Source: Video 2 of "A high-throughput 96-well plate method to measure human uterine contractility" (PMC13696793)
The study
The authors cut myometrium (uterine smooth muscle) from hysterectomies of non-pregnant women into slices about 1 mm thick, put one slice in each well of a U-bottom 96-well plate, and follow each fragment's projected area optically, as an alternative to force transducers in an organ bath.

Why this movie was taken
It appears to be a close-up of one fragment in one well, probably the baseline recording before any drug (baseline recordings last 20 min), but the text does not cite this file, so patient and treatment are not confirmed. The fragment floats free, unstretched, in DMEM:F-12 at 37 °C under 95% O2, 5% CO2. No stain or fluorescent marker: a monochrome camera views the plate lit by an LED panel above, so tissue is dark on a bright background. Stated acquisition rate 0.5 frames per second; printed clock (min:s) from 00:01 to 19:57. Scale bar 1 mm.

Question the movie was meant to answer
Does the outline or area of a single fragment change over time, and if so, how much, how often and for how long?

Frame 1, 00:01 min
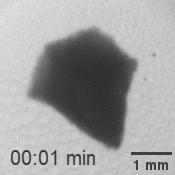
This fragment is a piece of uterine wall muscle: bundles of spindle-shaped smooth muscle cells running in several directions, held in collagen-rich connective tissue with small vessels. In myometrium generally, spontaneous depolarisation opens L-type calcium channels. The calcium that enters binds calmodulin and activates myosin light chain kinase, and phosphorylated myosin then pulls on actin. Gap junctions spread the excitation from cell to cell, so a whole bundle can shorten together. Relaxation follows as calcium is pumped out or back into stores and myosin phosphatase takes over. Such contractions are phasic, typically lasting tens of seconds to minutes, and need no nerve or hormone to start them.

Because this piece floats unstretched, shortening should draw in its outline instead of building force against a hook. The movie tests whether that happens spontaneously, and with what rhythm.

At the start the fragment is about 2.7 by 3 mm, roughly 5 mm² in projection, with the straight sides and corners left by cutting and a tapered lower end. Its paler upper-left margin is probably thinner or sloping tissue. The fragment may be resting, but one frame cannot separate relaxation from steady tone, so this outline is only the reference for later change.

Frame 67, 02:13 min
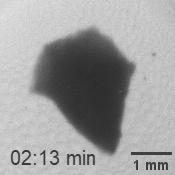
The fragment stays quiescent for just over two minutes and then, at about 02:07, abruptly begins to deform, probably as a spontaneous phasic contraction starts. Beforehand the outline widens by only about 1%, which fits resting tissue settling or the end of an earlier relaxation, although constant tone would look much the same. Within about 6 s the muscle narrows by roughly 8% between its left and right corners, while the tapered end extends about 0.13 mm and bends about as far toward the left-hand side. The projected area falls by only about 3%.

This fits bundles running across the piece shortening while the nearly incompressible tissue bulges along its length or in depth, so the outline changes shape more than area. The apex and left part of the upper edge hardly move, which argues against simple drift and suggests uneven recruitment or fibre orientation, though some tilting of the free-floating piece could contribute. An onset within seconds fits excitation spreading through coupled cells far better than slow swelling or settling. Only a later return of the outline would show that this is phasic.

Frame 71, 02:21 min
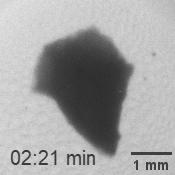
The contraction is still building: the muscle keeps shortening across its width, and the movement now involves both flanks. Over these 8 s the left and right corners draw closer by roughly another 3 to 4%, bringing total narrowing to about 11%, and the waist below them narrows somewhat more. The right corner also shifts about 0.06 mm, inward and toward the tapered end. The change accumulates steadily rather than in one jerk, as expected if cross-bridges are still cycling while calcium stays raised.

The right flank above the tip moves inward by about 0.07 mm and hollows progressively, so a small knob there stands out more. This local bending weakens the tilting explanation, since a rigid piece turning would not readily form such a notch; probably bundles beneath it shorten more than the stiffer or less active tissue at the knob. The tip extends another 0.05 mm, so the piece is now 4–5% longer than at rest. The area has still fallen by about 5–6%, so part of the displaced volume goes into length and the rest has probably bulged in depth, out of view. No relaxation is visible yet.

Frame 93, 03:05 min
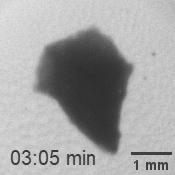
The muscle passes the peak of its contraction and just begins to relax. After the last note the left and right corners draw together by only about 3% more, slowing to a plateau near 02:45–02:57 at about 14% total narrowing. Calcium entry and myosin phosphorylation are probably still high enough there to hold the shortened state. From about 02:59 the corners separate again, by roughly 0.03 mm by 03:05. Projected area bottoms out at about 03:01, some 9–10% below its resting value.

The lower half turns slightly earlier than the width. During the plateau the left flank there creeps inward by roughly 0.05–0.1 mm, while the tip swings gradually back toward the right-hand side and, mostly after 02:55, retracts about 0.05 mm. Bundles in the lower half may be releasing first, or tension may simply be redistributing as the piece unbends. The still apex again argues against whole-piece drift, though slight tilting could contribute. The turn comes about 50 s after onset, a plausible active period for myometrium, but only a fuller return would confirm a phasic contraction.

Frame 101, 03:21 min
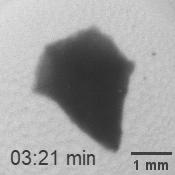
The muscle now relaxes clearly: the left and right corners move apart by about 0.07 mm, bringing back perhaps 30% of the width lost since onset. The tip keeps retracting, by about 0.06 mm, and swings further toward the right-hand side. The hollow above its knob flattens, so the local bending is easing too. These changes build gradually over the 16 s and reverse the onset pattern, while the apex stays still, so release of active shortening explains them better than drift.

Underneath, calcium is probably falling as channels close and pumps clear it, letting myosin phosphatase outpace the kinase. With no external load to stretch the muscle, elastic recoil of collagen and compressed tissue probably re-lengthens the cells. Tip retraction and widening now proceed together, which favours relaxation over fresh lengthwise shortening. Recovery is incomplete, but this reversal, beginning about 50 s after onset, supports a phasic contraction.

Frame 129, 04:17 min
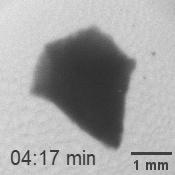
The muscle keeps relaxing, more slowly than before. Its left and right corners separate by another 0.1 mm or so over 56 s, compared with about 0.07 mm in the previous 16 s. Together, somewhat over half of the lost width is now back, supporting the phasic reading, although the event has already lasted about two minutes.

The tissue re-lengthens as it originally deformed, in reverse: the upper part of the left flank moves outward and its hollow becomes shallower, the right corner shifts back away from the tip, and the tip retracts by about 0.05 mm. Widening and tip retraction together favour bundles across the piece lengthening and weaken the idea of lengthwise shortening. The apex again stays still.

The declining pace would fit myosin phosphatase finishing its work at low calcium, with weak recoil of viscous connective tissue setting the speed. Slowly detaching cross-bridges could look the same. No new contraction interrupts the recovery.

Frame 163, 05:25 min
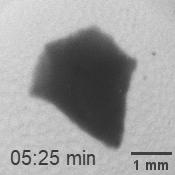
The muscle is in the slow tail of relaxation and no second contraction has started. Over 68 s the left and right corners separate by about another 0.07 mm, rather more than half the previous rate. About three quarters of the lost width is now back. Both flanks ease outward by a few hundredths of a millimetre, so projected area rises by about 2–3%, while the tip and upper edge hardly move.

This steadily slowing approach towards the resting shape suggests that active shortening has largely ended and that viscoelastic recoil of collagen and compressed tissue sets the pace. A little residual tone could look the same. The cells have probably returned to a low-calcium, repolarised state, in which potassium channels help hold the membrane below the threshold for L-type channel opening.

The full cycle, including its tail, now exceeds three minutes. With only one contraction seen, any repeat interval must be at least that long.

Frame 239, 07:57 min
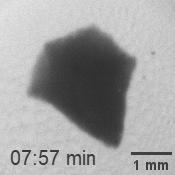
The muscle stays quiescent while the last of its shortening is undone, and no second contraction appears. Over 152 s the left corner eases outward and slightly toward the tip, and the width gains only about 0.04 mm, roughly a quarter of the previous rate. Nearly nine tenths of the lost width is probably now back. The right corner, tip and upper edge nearly keep their positions relative to one another, since their small common shift also moves the specks around the tissue and is therefore drift of the view.

Such slow creep, mostly at one corner, looks more like viscoelastic recoil of connective tissue than cells still actively relaxing, although fading residual tone remains possible. The membrane is probably resting below the L-type threshold, with no pacemaker depolarisation strong enough to recruit the bundles. In other myometrial preparations stretch raises excitability, so the lack of load here may help keep the pause long. Any repeat interval must exceed about 5.8 min from the first onset.

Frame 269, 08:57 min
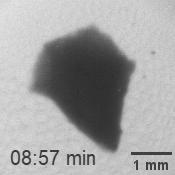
The muscle fires a second contraction, confirming that its activity is phasic and can recur without stretch. It stays quiescent until about 08:51; from 08:53 the left and right corners draw roughly 6% closer in about 4 s, while the tip extends about 0.1 mm and bends toward the left-hand side. The specks in the medium barely move, so this is not drift of the view.

The deformation closely repeats the first contraction: the left flank hollows, the right corner shifts toward the tip, and the knob above the tip stands out again. This suggests that excitation is recruiting much the same bundles, held by the same fibre architecture, and makes chance tilting unlikely. In other myometrial slices, too, local tissue paths were much alike from one spontaneous contraction to the next (PMC4280886).

The two onsets are about 6.8 min apart, though one interval does not establish a regular rhythm. Probably a slow depolarisation reached L-type threshold somewhere and spread through gap junctions, but the outline cannot show where it began. Shortening is visible, with no plateau or relaxation yet.

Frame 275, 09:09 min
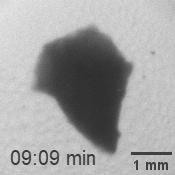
The second contraction is still building, with shortening again concentrated across the width. Over these 12 s the left and right corners draw roughly another 5% closer, bringing total narrowing since onset to about 11%, much like the early build-up of the first contraction. The muscle shortens progressively through the interval, so calcium is probably still high enough to keep myosin phosphorylated and cross-bridges cycling.

Deformation spreads into the lower half: the left flank hollows more deeply, while the right flank draws inward above the knob, which shifts about 0.08 mm toward the tip. The tip extends by about 0.05 mm, mostly early in the interval. The still apex and fixed specks again exclude drift. The tissue just inside the upper edge transmits more light, so it may be thinning as neighbouring bundles pull, or tilting slightly; the same brightening accompanied the first contraction. The repeated local bending supports the same contractile architecture being reused; no plateau or relaxation is clear yet.

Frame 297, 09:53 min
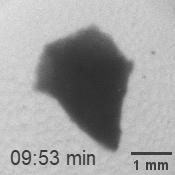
The second contraction passes its peak and the muscle starts to relax. Width keeps shrinking by another 2–3% until about 09:31, holds for several seconds, then rises slightly by 09:53, with about 0.05 mm between the corners regained. That late gain is small, but the tip retracts by about 0.06 mm, mostly after 09:39, and the hollow above the knob flattens, as in the first relaxation.

The lower half also swings back toward the right-hand side, so its left flank still moves inward while its right flank moves outward. This probably reflects unbending as bundles release unevenly, rather than fresh shortening on the left. The still upper edge and fixed specks again exclude drift.

Relaxation starts roughly a minute after onset, close to the first cycle's timing, so each burst of excitation probably keeps calcium and myosin phosphorylation high for a similar time. Clearance and myosin phosphatase are now probably gaining the upper hand, but most of the lost width has not returned.

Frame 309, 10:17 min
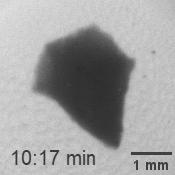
The muscle is now clearly in its second relaxation: over 24 s the left and right corners move about 0.08 mm farther apart. With the earlier gain, perhaps two fifths of the lost width is back. The recovery builds gradually, with no sudden release, at a pace similar to early relaxation in the first cycle.

The right corner shifts roughly 0.06 mm back away from the tip, the right flank eases outward, and the knob loses prominence as its hollow fills. The tip retracts by about 0.06 mm and swings a little farther toward the right-hand side. These movements exceed the tiny shared shift of the specks, so they are mainly changes in the tissue.

About 80–90 s after onset, the cells are probably lowering calcium and dephosphorylating myosin faster than the kinase can phosphorylate it, while elastic recoil re-lengthens bundles across the piece. The matching reversal suggests a reproducible contraction cycle, although the outline cannot separate falling activation from slow mechanical recoil.

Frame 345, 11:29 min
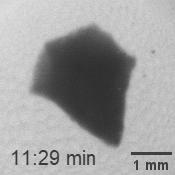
The muscle continues its second relaxation, now slowing into a tail. The left and right corners separate by another 0.08 mm or so in 72 s, about a third of the previous rate, and most of this gain comes before about 10:53. Perhaps two thirds of the lost width is back roughly 2.6 min after onset, close to the first cycle's recovery at a similar stage.

Most of the re-lengthening is at the left corner, which moves outward and slightly toward the tip while the left flank eases out below it. The tip retracts by about 0.05 mm, and the knob blends further into the right flank. The upper edge and specks hardly move, so this is recovery of the tissue.

The repeated slowing suggests that active force is largely fading and that recoil of viscous connective tissue increasingly sets the pace, though slowly detaching cross-bridges would look similar. The cells are probably repolarised, and no third contraction interrupts them.

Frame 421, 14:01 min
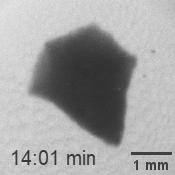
The muscle is in the slow tail of its second relaxation and stays quiescent, with no third contraction. Over 152 s the left and right corners separate by about another 0.07 mm, roughly two fifths of the previous rate. That brings back perhaps nine tenths of the lost width about 5 min after onset, close to the first cycle's course.

The left corner again gains most, moving outward and slightly toward the tip. The right corner and right flank also ease outward by a few hundredths of a millimetre, while the tip retracts very slightly. The specks and upper edge stay nearly fixed, so both sides are re-lengthening rather than drifting.

With calcium probably near resting level, collagen recoil is likely finishing the job, although fading tone remains possible. The membrane is probably below the L-type threshold. If the first interval, about 6.8 min, reflects a pacemaker rhythm, the next contraction should start near 15:40; one interval cannot establish that.

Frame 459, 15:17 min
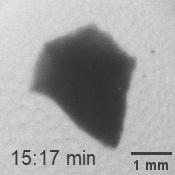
The muscle fires a third contraction, so its spontaneous activity now looks like a slow, fairly regular rhythm. It stays quiescent until about 15:13, with its outline essentially unchanged; then within about 4 s the left and right corners draw roughly 4% closer. The left corner moves first and most, inward and away from the tip, and the left flank hollows below it. The tip extends about 0.06 mm and bends about as far toward the left-hand side, as at the earlier onsets, while the specks stay nearly fixed.

This onset, at about 15:15, comes about 6.4 min after the second, slightly sooner than the previous 6.8 min and before the time I projected. A slow pacemaker-like depolarisation probably brings the membrane back to L-type threshold each time, with timing that varies modestly. The repeated deformation again suggests that much the same coupled bundles are recruited, although the outline cannot locate the initiating cells. In other human myometrium initiation sites appear to be mobile rather than fixed (PMC13134432). Shortening is still at an early stage.

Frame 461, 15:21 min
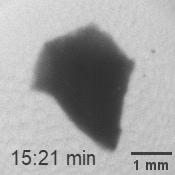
The third contraction is building quickly, and shortening now involves the right flank and lower half as well as the left corner. In 4 s the left and right corners draw about 3% closer, bringing total narrowing to roughly 7%. The muscle shortens progressively, so cross-bridges are probably cycling fast while calcium is still raised. The right flank moves inward by up to about 0.07 mm and hollows above the knob, which stands out again. The right corner shifts about 0.04 mm toward the tip, which extends another 0.06 mm. The specks and apex stay still, excluding drift.

The left corner led at this onset and the right flank followed within seconds. That could be excitation spreading through gap junctions, but conduction in other myometrium is usually about 1–3 cm per second (PMC7530703), which would cross this piece in well under a second. Slower force build-up or passive pulling by neighbouring bundles is therefore the likelier cause of most of the delay, and the second contraction showed no clear left-side lead. The repeated hollow and knob again suggest reuse of the same bundles. No plateau is visible yet.

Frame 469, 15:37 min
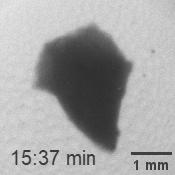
The third contraction is still building but slowing towards its peak. The left and right corners draw about another 4% closer, bringing total narrowing to roughly 11%, and most of that comes by about 15:29. This is about four fifths of the full depth of the first two events, and follows their course at the same stage, so each burst probably recruits a similar amount of muscle. Calcium is likely still high enough to keep myosin phosphorylated, with shortening slowing as cross-bridges work against compressed tissue and collagen.

The deformation concentrates at the waist. The left flank hollows by about 0.05–0.07 mm just below its corner, while the right flank moves inward by about 0.07 mm and the knob stands out further as it shifts toward the tip. The tip extends only about 0.03 mm. Tissue inside the upper edge again transmits more light, as in the earlier contractions, so thinning or slight tilting recurs with shortening. The specks stay fixed, and no relaxation is visible yet.

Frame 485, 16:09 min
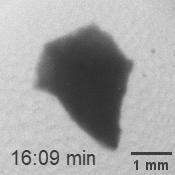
The third contraction reaches its peak and the muscle then starts to relax, with the lower half turning slightly before the width. The left and right corners draw nearly 2% closer until about 15:57, when total narrowing is about 13%, then regain roughly 0.04–0.05 mm by 16:09, so they end about as far apart as they began. Meanwhile the tip retracts by about 0.05 mm, mostly after 16:00, and swings a similar distance toward the right-hand side. The lower left flank moves inward while the right flank moves outward, and the knob shifts back from the tip as its hollow flattens. Projected area keeps falling until about 16:05, since this unbending takes area from the lower half while the width is already recovering. The apex and specks stay still.

The turn comes about 40–50 s after onset, close to the first two contractions. Calcium is probably now beginning to fall. Tip reversal led the width by a few seconds in the earlier cycles too, so bundles in the lower half may release first. Elastic unbending as tension redistributes could produce the same change.

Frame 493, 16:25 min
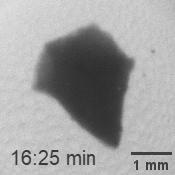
The muscle is now clearly in its third relaxation, and width recovery has joined the unbending of the lower half that came first. Over 16 s the left and right corners move about 0.07 mm farther apart, so roughly a third of the lost width is back. The gain is gradual, with no sudden release. The right corner shifts about 0.04 mm back away from the tip, the right flank eases outward, and the hollow above the knob flattens further. The tip retracts about 0.05 mm and swings a little farther toward the right-hand side, while the apex and specks stay nearly fixed.

This is about 70 s after onset, similar to the first two cycles, so the time the cells stay activated seems reproducible. Calcium is probably falling and myosin phosphatase gaining over the kinase, with elastic recoil re-lengthening the bundles across the piece. The repeated order, tip slightly ahead of width, fits earlier release in the lower half, although redistribution of tension alone could produce it.

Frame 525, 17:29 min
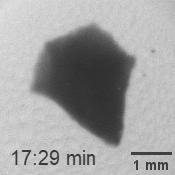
The muscle carries on through its third relaxation and is slowing into the tail, with no new contraction. Over 64 s the left and right corners separate by another 0.1 mm, about a third of the previous rate. Roughly two thirds of the width lost in this contraction is now back about 2.2 min after onset, at least as much as in the first two cycles at this stage.

The upper part of the left flank eases outward below its corner and its hollow becomes shallower, while the right flank moves outward by about 0.04 mm. The tip retracts about 0.05 mm, mostly before 16:57. The specks and apex stay still, so the tissue itself is re-lengthening.

Calcium is probably near resting level and most myosin dephosphorylated, leaving slowly detaching cross-bridges and collagen recoil to set the pace. The repeated slowing fits similar passive mechanics after each burst, although the outline cannot show when active force ends.

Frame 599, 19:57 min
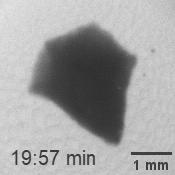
The muscle ends the recording in the slow tail of its third relaxation, quiescent and with no fourth contraction. Over 148 s the left and right corners separate gradually by another 0.09 mm or so, under two fifths of the previous rate. About nine tenths of the width lost in this contraction is back nearly 5 min after onset, as in the second cycle. The left corner eases outward and slightly toward the tip as its flank fills out, while the right corner moves outward by about 0.03 mm. The tip barely retracts beyond the specks' tiny shared shift.

Calcium is probably near resting level, leaving collagen recoil to finish. The width from which each contraction started fell by about 1% each time, so recovery was never quite complete and a little shortening built up, from residual tone or slow tissue creep. At intervals of 6.4–6.8 min, the next onset would fall after about 21:35, so its absence does not show the rhythm stopping.

Unstretched and without visible stimulus, the fragment contracted three times in 20 min, each time narrowing about 13–14% within roughly 45–50 s and recovering over several minutes. Projected area fell only 9–10%, because lengthening toward the tip offset part of the narrowing, so area understates the shortening across the piece.

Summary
The fragment is unloaded uterine smooth muscle that shortens spontaneously in phasic bursts. In myometrium generally, depolarisation opens L-type calcium channels, calcium-calmodulin activates myosin light chain kinase, and gap junctions spread excitation through bundles. Calcium clearance and myosin phosphatase then allow relaxation.

Here the muscle rested until about 02:07, then contracted. It contracted again from about 08:53 and 15:15. Each time it narrowed by about 13–14%, mostly within 20–30 s of onset, while its tapered tip extended, lengthening the piece by 4–5%, and bent. Peak narrowing came around 02:55, 09:37 and 15:57. Relaxation began about 50 s after onset and slowed into a tail lasting several minutes. About nine tenths of each loss was regained by 07:57, 14:01 and 19:57.

Bundles running across the piece probably did most of the shortening, with elastic recoil of connective tissue restoring the shape. Calcium, voltage and force were not measured, so the molecular sequence is inferred.

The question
Yes, the outline and area change repeatedly. The fragment contracted three times in 20 min, with onsets about 6.8 and 6.4 min apart. Each event lasted several minutes including its tail.

Projected area fell from about 5.1 to 4.6 mm² (lowest at 03:01), from 5.0 to 4.6 mm² (09:41) and from 5.0 to 4.55 mm² (about 16:05), ending near 4.9 mm²; absolute values depend on where the blurred edge is drawn. Each contraction therefore cost 9–10% of area, less than the 13–14% lost in width, because the piece lengthened. If volume was constant, it must also have thickened by about 10%. Width and area before each contraction were about 1% lower than before the last, so recovery was not quite complete.

The companion whole-plate recording shows the same fragment contracting at the same clock times in well A2, while other wells contract at their own times. A plate-wide disturbance is therefore not the cause.

The movie answers clearly whether and how often change occurs, but only partly how much and how long, because depth is unseen and recovery incomplete. Key frames are 02:13, 03:05, 08:57, 09:53, 15:17, 16:09 and 19:57.

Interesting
First, the unstretched muscle keeps a slow rhythm with intervals of 6.4–6.8 min. This suggests intrinsic pacemaking without external load. I am confident of the recurrence, less so of regularity from two intervals. Most other fragments on the plate repeat faster, typically about every 4 min, so each piece seems to set its own pace. Longer recordings with calcium imaging, nifedipine and tetrodotoxin would test its origin and any nerve contribution.

Second, the muscle repeats the same deformation: the flanks hollow, the knob stands out and the tip bends toward the left-hand side. Other spontaneously active myometrial slices also retrace similar local paths (PMC4280886). The tip's rapid reversal leads width recovery by a few seconds each time. Fixed fibre architecture is likely; earlier release of lower bundles is only possible. Calcium mapping, followed by fibre-orientation imaging of the same piece, could separate activation from passive unbending.

Third, shortening takes tens of seconds but recovery takes minutes and is nearly complete at best before the next event. Viscous matrix recoil or slowly detaching cross-bridges could limit it. The asymmetry is clear, its cause uncertain. Inhibiting myosin during the tail, or measuring recoil of passive tissue after brief compression, would distinguish them.

